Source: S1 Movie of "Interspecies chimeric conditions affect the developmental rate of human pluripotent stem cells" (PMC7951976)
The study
The authors mix human embryonic stem cells with mouse epiblast stem (EpiS) cells, put them through neural differentiation together for up to six weeks, and use RNA sequencing to test whether the presence of mouse cells changes the timing of human gene expression.

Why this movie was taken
It is part of the basic description of the mixed cultures. Cells of both species were separated into single cells and seeded on Matrigel at 10% human to 90% mouse in neural differentiation medium. Human H9 cells express nuclear H2B-mCherry (red); mouse EpiS cells express cytoplasmic EGFP (green). A single field is shown, with phase contrast, green and red channels overlaid. 10X objective, one image every 30 min for about 6 days, starting at day 1 of differentiation; the printed clock runs from 00:00 to 143:00 (hours:minutes). Medium was replaced about every 24 h, and images with condensation were removed, so there may be jumps. Scale bar 200 µm.

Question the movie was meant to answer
How do the human and mouse cells behave and arrange themselves relative to each other when cultured together?

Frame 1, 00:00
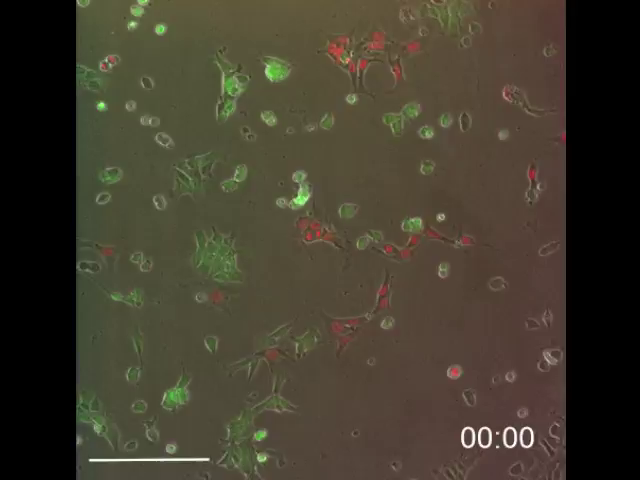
The culture mixes two pluripotent cell types of matching developmental stage: human H9 embryonic stem cells, marked by H2B-mCherry on their chromatin, and mouse EpiS cells, filled with cytoplasmic EGFP. Both resemble post-implantation epiblast, and in neural differentiation medium such cells normally leave pluripotency, become neuroepithelial progenitors and later make neurons. Mouse cells run this programme in days, human cells in weeks. The study asks whether mouse neighbours shift the human schedule; this movie asks the prior question of whether the species grow in contact, mix or sort apart.

At day 1 the cells are still recovering from dissociation, and most of the Matrigel is bare. Some mouse cells have flattened into small, cohesive islands with spiky edges, while many others remain rounded, as singles or pairs, and are probably poorly attached, dividing or dying. Human cells are mostly spread and elongated, sending out thin processes, and many sit in small same-species groups or chains. One day allows few divisions, so these groups probably reflect re-aggregation or incomplete dissociation as well as proliferation. Contact between species is limited to a few spots, such as mouse cells touching a human chain. Some cells show neither marker clearly, so weak EGFP may hide part of the mouse population.

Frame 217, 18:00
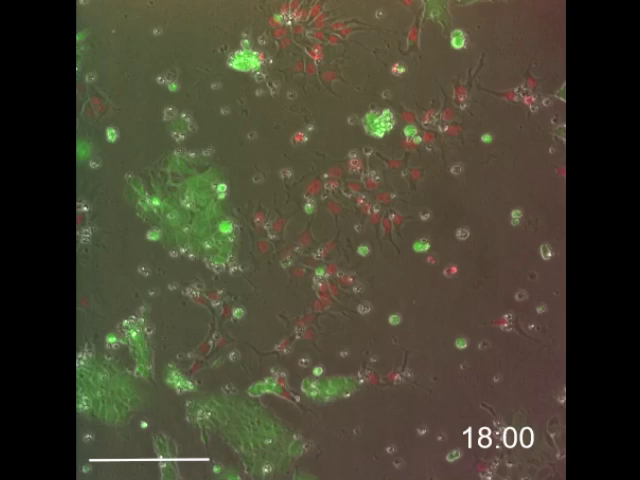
The two species are sorting into separate territories as survivors gather with their own kind. Neighbouring mouse islands crawl together and fuse, most clearly between 12 and 18 h, into broad, tightly packed epithelial sheets. Merging adds area faster than division alone could. Other mouse cells stay in compact, rounded clumps, whose stronger EGFP signal probably reflects thickness rather than expression.

Human cells first link into chains, then by 18 h spread into a looser network with long processes at its edges. H2B-mCherry nuclei rise about two and a half fold, from roughly 31 to 76. That is more than one division per cell in 18 h, so cells settling or moving into the field probably add to proliferation. Where the species touch, as at the small mouse islands flanked by human cells, they abut without interspersing. Differences in cadherin adhesion or cortical tension could explain this, but so could same-species growth from separate starting groups.

Many isolated cells have disappeared while small, refractile, often unlabelled bodies have accumulated, including on the colonies. This supports substantial death among poorly attached cells, and suggests that not every unmarked body is a mouse cell with weak EGFP.

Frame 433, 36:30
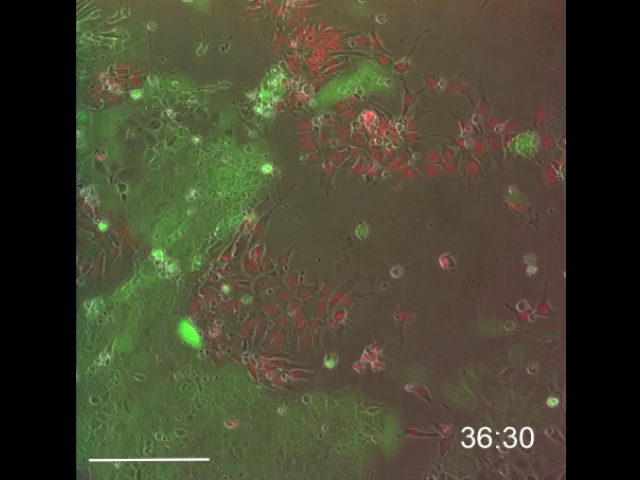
The sorting is now becoming a boundary between tissues. Mouse sheets expand and fuse into an almost continuous epithelium, and after 33 h the upper and lower sheets join, pinching a human patch off from the main human colony. Division and spreading probably both contribute.

The human network draws apart into two dense colonies by about 27 h, leaving bare Matrigel between them, which suggests that human cells prefer each other to the matrix. They are also dividing: condensed, bar-like H2B-mCherry figures at 33:30 look like metaphase plates.

The species touch along long fronts, with elongated human cells lining the sheet's edge but few entering it, so contact alone does not make them mix. This fits weaker adhesion between species, though physical confinement could also contribute.

One bright mouse clump dims as it flattens into an island between human cells, supporting thickness as the source of its brightness. Loose bodies mostly vanish between 27:00 and 30:30, probably washed away by a medium change.

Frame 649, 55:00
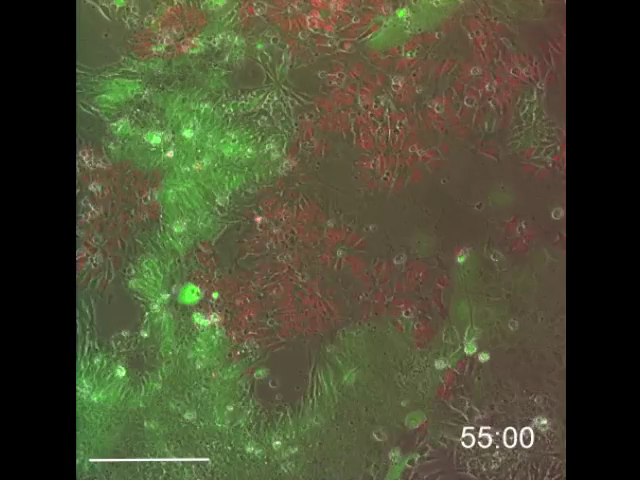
The mouse sheet is shifting from flat expansion to contraction, while the human colonies keep growing. From about 42:30 its cobblestone cells lengthen and line up in streaks, and by 48:30 a gap opens between the sheet and the lower human colony. This looks like actomyosin tension pulling a cohesive epithelium inward, perhaps as it compacts into neuroepithelium, though shape alone cannot show fate. EGFP brightens where the sheet bunches, probably from thickening.

Between 51:00 and 52:00 the loose cells vanish and the whole field shifts, probably at a medium change. In that hour the gap below the human colony widens sharply, and bare Matrigel appears below the left-hand human patch, where aligned mouse cells had been. The alignment and first gap came earlier, so washing did not start the contraction, but it probably freed weakly attached cells from a sheet already under tension.

The human colonies fill with more closely packed nuclei, the upper groups join, and the left-hand patch enlarges, partly because the shift reveals more of it. They also spread over bare Matrigel, weakening my earlier idea that they prefer each other to matrix. Borders stay sharp, even around the mouse island within human territory. Where the gap opens, the mouse sheet parts from its human neighbours, consistent with weak adhesion between species.

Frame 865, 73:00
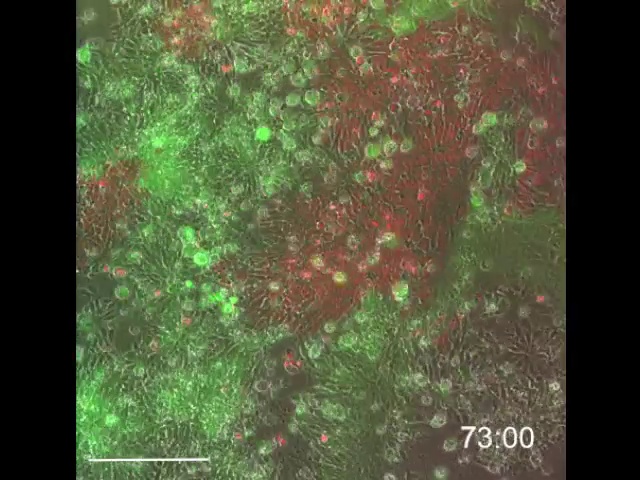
Both species are closing up the open ground, and the culture is becoming a nearly confluent mosaic. The upper and lower human colonies advance across the bare Matrigel between them and join by about 67 to 70 h, probably through spreading and division. Mouse cells fill the clearing beside the upper human colony, so the sheet's contraction was local rather than a general retreat. The gap below the lower human colony is different. It loses about a third of its area by 60 h, then persists and lengthens away from the colony. By 73:00 loose bodies cover so much of it that its true size is hard to judge. The mouse neck broadens again as the left-hand human patch becomes smaller, perhaps through crowding. The main borders stay distinct even under crowding, which favours cohesive same-species territories.

The mouse sheet becomes a dense, swirling mesh of slender cells, compatible with neural progression but not proof of it.

Loose bodies accumulate steadily from 58 h. Many carry EGFP, suggesting mouse-cell shedding and death; compact, bright H2B-mCherry spots probably include dying human nuclei. Their scatter over both territories is more likely debris than mixing. One very bright mouse clump stretches, then breaks into several smaller bright bodies between 67 and 73 h, which could be death or the clump coming apart into separate cells.

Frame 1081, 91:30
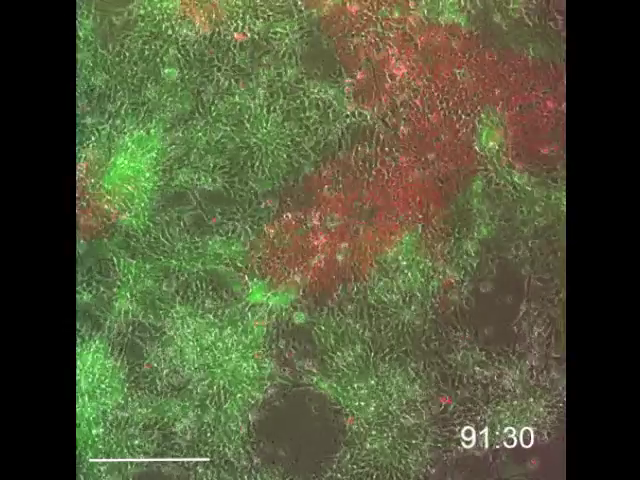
Opposing tensions are remodelling the mouse sheet, which opens some gaps while closing others. By 75:00 the loose bodies are gone and the field has shifted, probably at a medium change, and the long gap below the main human colony is still there, so part of its earlier closure was only debris lying over it. From 75:00 to 78:30 thin processes crossing this gap thicken into a cellular strand that divides it in two. The upper opening fills in, while the lower enlarges into a near-circle by 85:30, as expected when a cohesive edge is pulled outward. Another gap opens beside the left-hand mouse mound at about 85:30 and is mostly recovered by 91:30. Slender mouse cells radiate from several foci, suggesting local contraction centres; true neural rosettes would need polarity markers.

The main human colony condenses into a narrower, denser band as mouse cells occupy its upper-left margin. Human territory falls by roughly a fifth between 75:00 and 88:30, then holds steady. The left-hand patch shrinks beside an expanding bright mouse mound, supporting crowding or compaction. The border stays sharp.

Several very bright mouse cells persist where the bright clump broke up, shift along the human border and lengthen, so at least part of that clump survived.

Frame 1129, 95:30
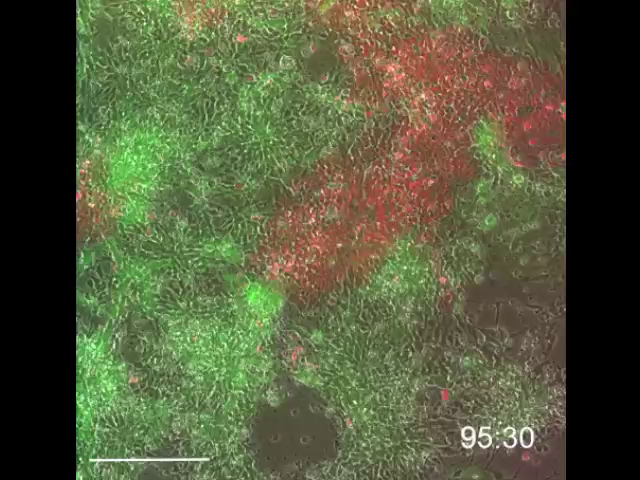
The mouse sheet is now repairing most of its gaps, so cell spreading is locally offsetting the tension that opened them. Slender mouse cells send processes across the clearing between the left-hand mound and the main human colony, turning it into a mesh by 95:30. The clearing beside the upper human colony also narrows. The large round opening has stopped enlarging and draws in slightly, though its edge stays smooth with little sign of cells crawling in. The right-hand opening instead broadens sideways, so tension still wins there.

The very bright mouse cells at the human colony's tip draw together from two lobes into one compact clump, so their earlier lengthening was temporary. Mutual adhesion or contraction could explain this; they stay outside the human territory.

The species border hardly moves, suggesting that mouse remodelling does not readily drive mixing. A few H2B-mCherry bodies gather in the strand above the round opening, but could be debris or stray human cells.

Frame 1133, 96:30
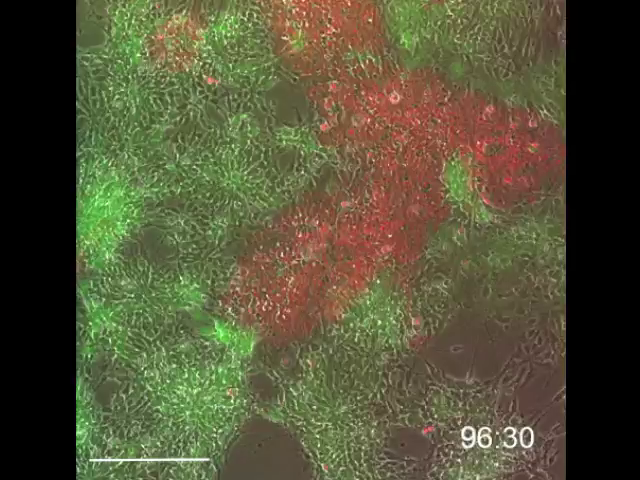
The mouse sheet is opening gaps again, reversing much of the repair I described at 95:30. The clearing beside the left-hand mound is smooth again, the hole beside the upper human colony is wider, and a small round opening has appeared in the strand above the large one, whose size hardly changes. The whole field shifts and loose bodies vanish at once, so a medium change probably came first, as before the openings at 76:30. Fluid shear or a contractile response could release weakly attached mouse cells under tension. The H2B-mCherry bodies in that strand are largely gone, which favours debris over resident human cells.

The bright mouse clump is two-lobed and elongated again, so its compaction was reversible. The human colony keeps its outline, with no sign of tearing or mixing. The newly exposed upper area shows the same mosaic: human territory continues upward, with a small human patch enclosed by mouse cells and a mouse island inside human cells.

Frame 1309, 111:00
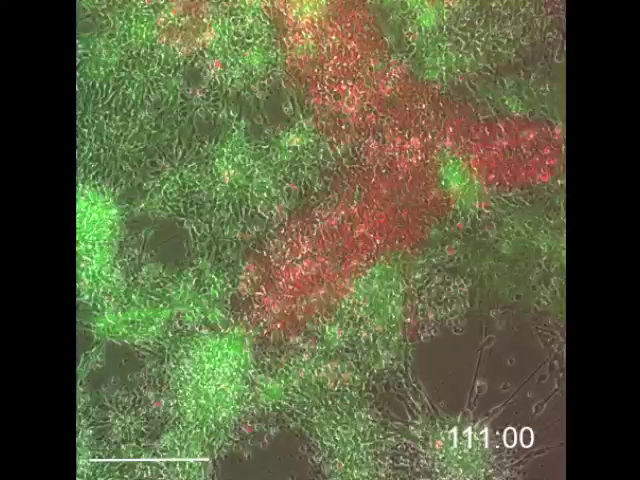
The mouse sheet is condensing into thick mounds joined by thinner tissue, so contraction now outweighs repair in several places. EGFP brightens and fills out in the left-hand mound and in a second mound below the human colony's tip, probably mainly through cell piling. The bright two-lobed clump merges into this second mound by about 104:00. A new opening grows beside it from 101:30, while the small opening in the neighbouring strand fills in.

Toward the lower right, the cellular bridge between two clearings thins to a few taut threads by 104 to 106 h, leaving one large space. Rounded bodies sit along the threads, which fan from a mouse mound. They could be stretched cell tethers or early neurites; a neuronal marker would be needed to tell.

The human colony's right arm narrows and the enclosed mouse island becomes compact and brighter, but the territories remain distinct. Mixed signal at the upper human colony could be overlapping layers rather than interspersed cells.

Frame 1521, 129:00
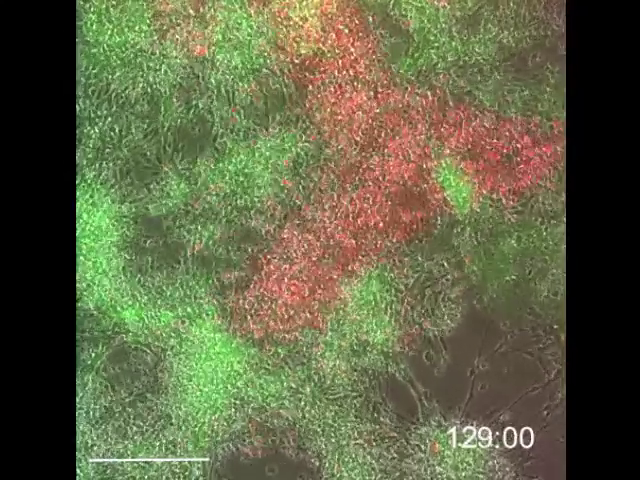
The mouse sheet fills several of its gaps and thickens, so cell addition and spreading now mostly offset the contraction that dominated at 111:00. The clearing beside the left-hand mound becomes largely a cellular mesh by about 120:00, but small smooth openings show in it again by 129:00, so the balance is still shifting. The lower-left opening narrows. The lower round one does not visibly fill with sheet; round bodies, some with H2B-mCherry, collect over it instead. The left-hand and second mounds become linked by a broad EGFP-rich ridge, and their edges soften. Division, spreading or outflow from the mounds could supply these cells.

Loose bodies build up without the sudden clearing and field shift that marked each probable medium change so far, although one would have been due near 120 h. The medium may therefore not have been replaced here.

The large lower-right clearing stays open. Some threads persist for 18 h, so they are more durable than transient tethers, though that does not establish them as neurites.

The human colony becomes more finely textured within a similar outline, probably by packing more cells into the same space. Its right arm broadens again, so the earlier narrowing was temporary. The enclosed mouse island narrows but remains intact, and the main border holds. Mixed signal expands only at the upper human colony, where overlapping layers remain likely.

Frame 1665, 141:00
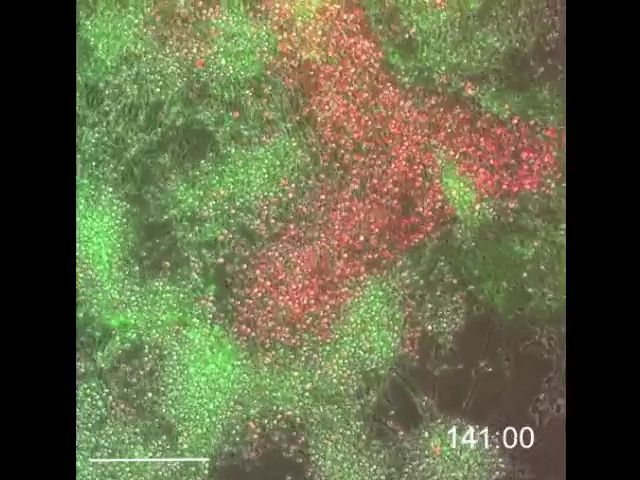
Refractile round bodies accumulate over both species almost together, which points to stress and shedding, perhaps with death, rather than a step in differentiation. The mesh of slender cells still looks normal at 133:00, but from about 135:00 it is increasingly hidden by round bodies that cover mouse and human territories alike by 141:00. H2B-mCherry in the human colony becomes more punctate, compatible with nuclear condensation, though a death marker would be needed. From above, rounding of attached cells cannot be told from loose cells lying on an intact layer. Because two species on different schedules change within hours, a shared cause is likely. Exhausted, acidified medium is plausible, since no clearing of bodies has marked a medium change since 96:30; lost incubation control or focus drift could add to it.

In the lower-right clearing, some short side strands fragment by about 140:00, but the main long thread stays continuous. Not all attached structures are therefore failing.

The enclosed mouse island dims and loosens, and rounded H2B-mCherry bodies scatter across the human border, more likely shed cells than mixing. The main territories persist.

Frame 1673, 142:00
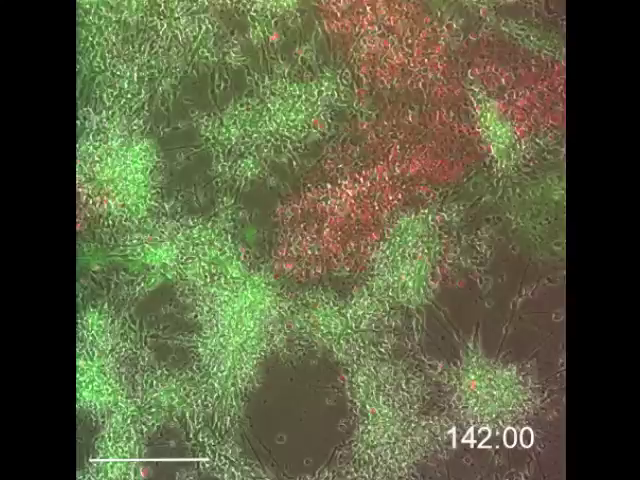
Most attached cells of both species have kept their architecture, but part of the culture has come away. The round bodies vanish together as the field shifts, probably at a medium change, uncovering slender mouse cells and a finely textured human colony. H2B-mCherry signal over the human colony falls by about a third within the hour, whereas EGFP in the mouse mounds hardly changes. Many human cells, dead or rounded, were therefore probably piled on the colony and washed off, although a focus change could contribute. The main long thread still spans the lower-right clearing, with shorter spikes fanning from the mouse mound.

The mouse sheet again has smooth openings beside the left-hand mound and the human colony's tip, and the lower one is nearly circular. The clearing beside the mound is several times larger than it was at 133:00, before the bodies spread over it, so real detachment or retraction has occurred as well as uncovering. As after earlier changes, fluid shear probably removed weakly held cells and tension widened the gaps.

The enclosed mouse island is compact again, and the shift brings the left-hand human patch back into view beside its mouse mound. Same-species territories thus survive the disturbance, with little sign of mixing.

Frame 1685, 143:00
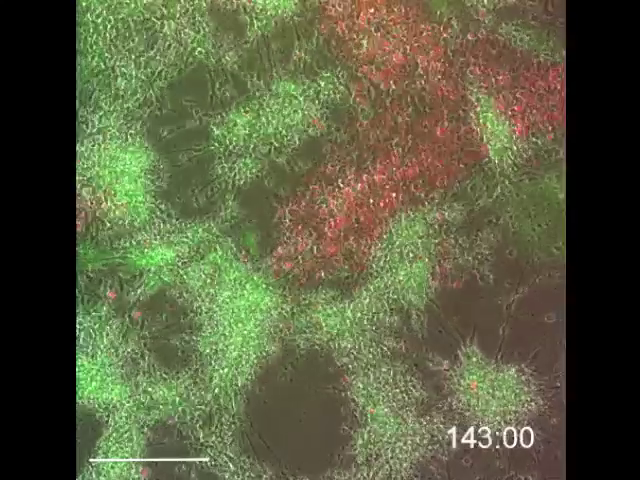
The mouse sheet is still under tension, and it keeps pulling away from the clearing beside the left-hand mound. The EGFP-bright patch on the clearing's far side draws back slightly over the hour, and the clearing grows by roughly a third, leaving a smoother space crossed by a few thin strands. Because this continues after the probable medium change, it favours contraction of the sheet over simple uncovering of gaps, although focus may sharpen the edges. The large round opening hardly changes, so tension and adhesion are probably near balance there.

Isolated H2B-mCherry bodies appear or vanish within half an hour, including two new ones near the lower-left opening. That is too abrupt for cells migrating through the sheet and fits loose human cells or debris settling and drifting.

The human colony, the enclosed mouse island and the main long thread persist, and the colony's H2B-mCherry signal stays at its new, lower level rather than falling further. By the end, the species share long borders while remaining largely in separate territories. Contact is therefore extensive at those borders, but limited inside each territory.

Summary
Human H9 cells (H2B-mCherry) and mouse EpiS cells (EGFP) begin as scattered cells and small, mostly same-species groups at 00:00. By 18–36 h, mouse islands fuse into cohesive epithelial sheets, while human chains become networks and then dense colonies. Division, spreading and same-species cohesion probably all contribute. From about 42 h the mouse cells lengthen, align and locally pull back, opening gaps. Human groups expand and join by 67–70 h, making a nearly confluent mosaic. Between 75 and 88 h human territory loses roughly a fifth of its area as the main colony condenses into a narrower band and mouse cells occupy its margin.

Thereafter the human outline changes only modestly, while the mouse sheet alternates between opening gaps (96:30, 142:00) and filling them (95:30, about 120:00), and piles into thick mounds. Contractile tension, spreading and probably flow at medium changes compete here. Loose bodies clear abruptly near 27:30, 51:30, 74:30, 96:00 and 141:30, but not near 120 h. Round bodies covering both territories near 141:00 are gone by 142:00, revealing largely preserved architecture, but with about a third less H2B-mCherry signal over the human colony. Slender cells fit neural progression, but the movie does not show fate.

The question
The movie answers the arrangement question clearly for this field. The species form cohesive, adjoining territories with long, fairly sharp borders and little visible mixing. The frames at 36:30, 55:00, 95:30, 129:00 and 143:00 show this, and the mouse island enclosed by human cells persists as a distinct patch. A second field of the same time course (S2 Movie) also keeps same-species patches, with smaller human ones. Most contact is therefore at borders, leaving many human cells with mainly human neighbours.

Overlaid signal at the upper human colony, especially at 129:00, may be stacked layers, and single mouse cells with weak EGFP could be missed. Without single-species controls, neither field can separate active sorting from growth of same-species groups already present at 00:00. They say nothing about developmental timing.

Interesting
First, human territory shrinks mainly between 75 and 88 h as mouse cells advance, and human patches also shrink in the second field. This could be compaction, crowding or cell competition; in other work, primed human cells cultured with mouse EpiS cells underwent apoptosis that required direct contact (PMC8096873). I am confident of the area loss in the main colony, not its cause; the left-hand patch lies at the field's edge. Tracking nuclei, staining cleaved caspase-3 and comparing human-only cultures would test it.

Second, gaps repeatedly open or widen in the mouse sheet at probable medium changes (52:00, 96:30, 142:00), and several refill. Human colonies keep their outline, though the last change apparently strips many human cells from their surface. The mouse sheet may be under higher tension or more weakly attached. Confidence is moderate. Logged, gentle medium exchange, myosin inhibition and laser cuts in both tissues would separate flow from contraction.

Third, long threads span the lower-right clearing from about 104 h, and the main one is still continuous at 143:00. They could be early neurites or stretched cell tethers. Their persistence is fairly certain, their identity is not. TUBB3 staining and sparse membrane labelling would distinguish them.

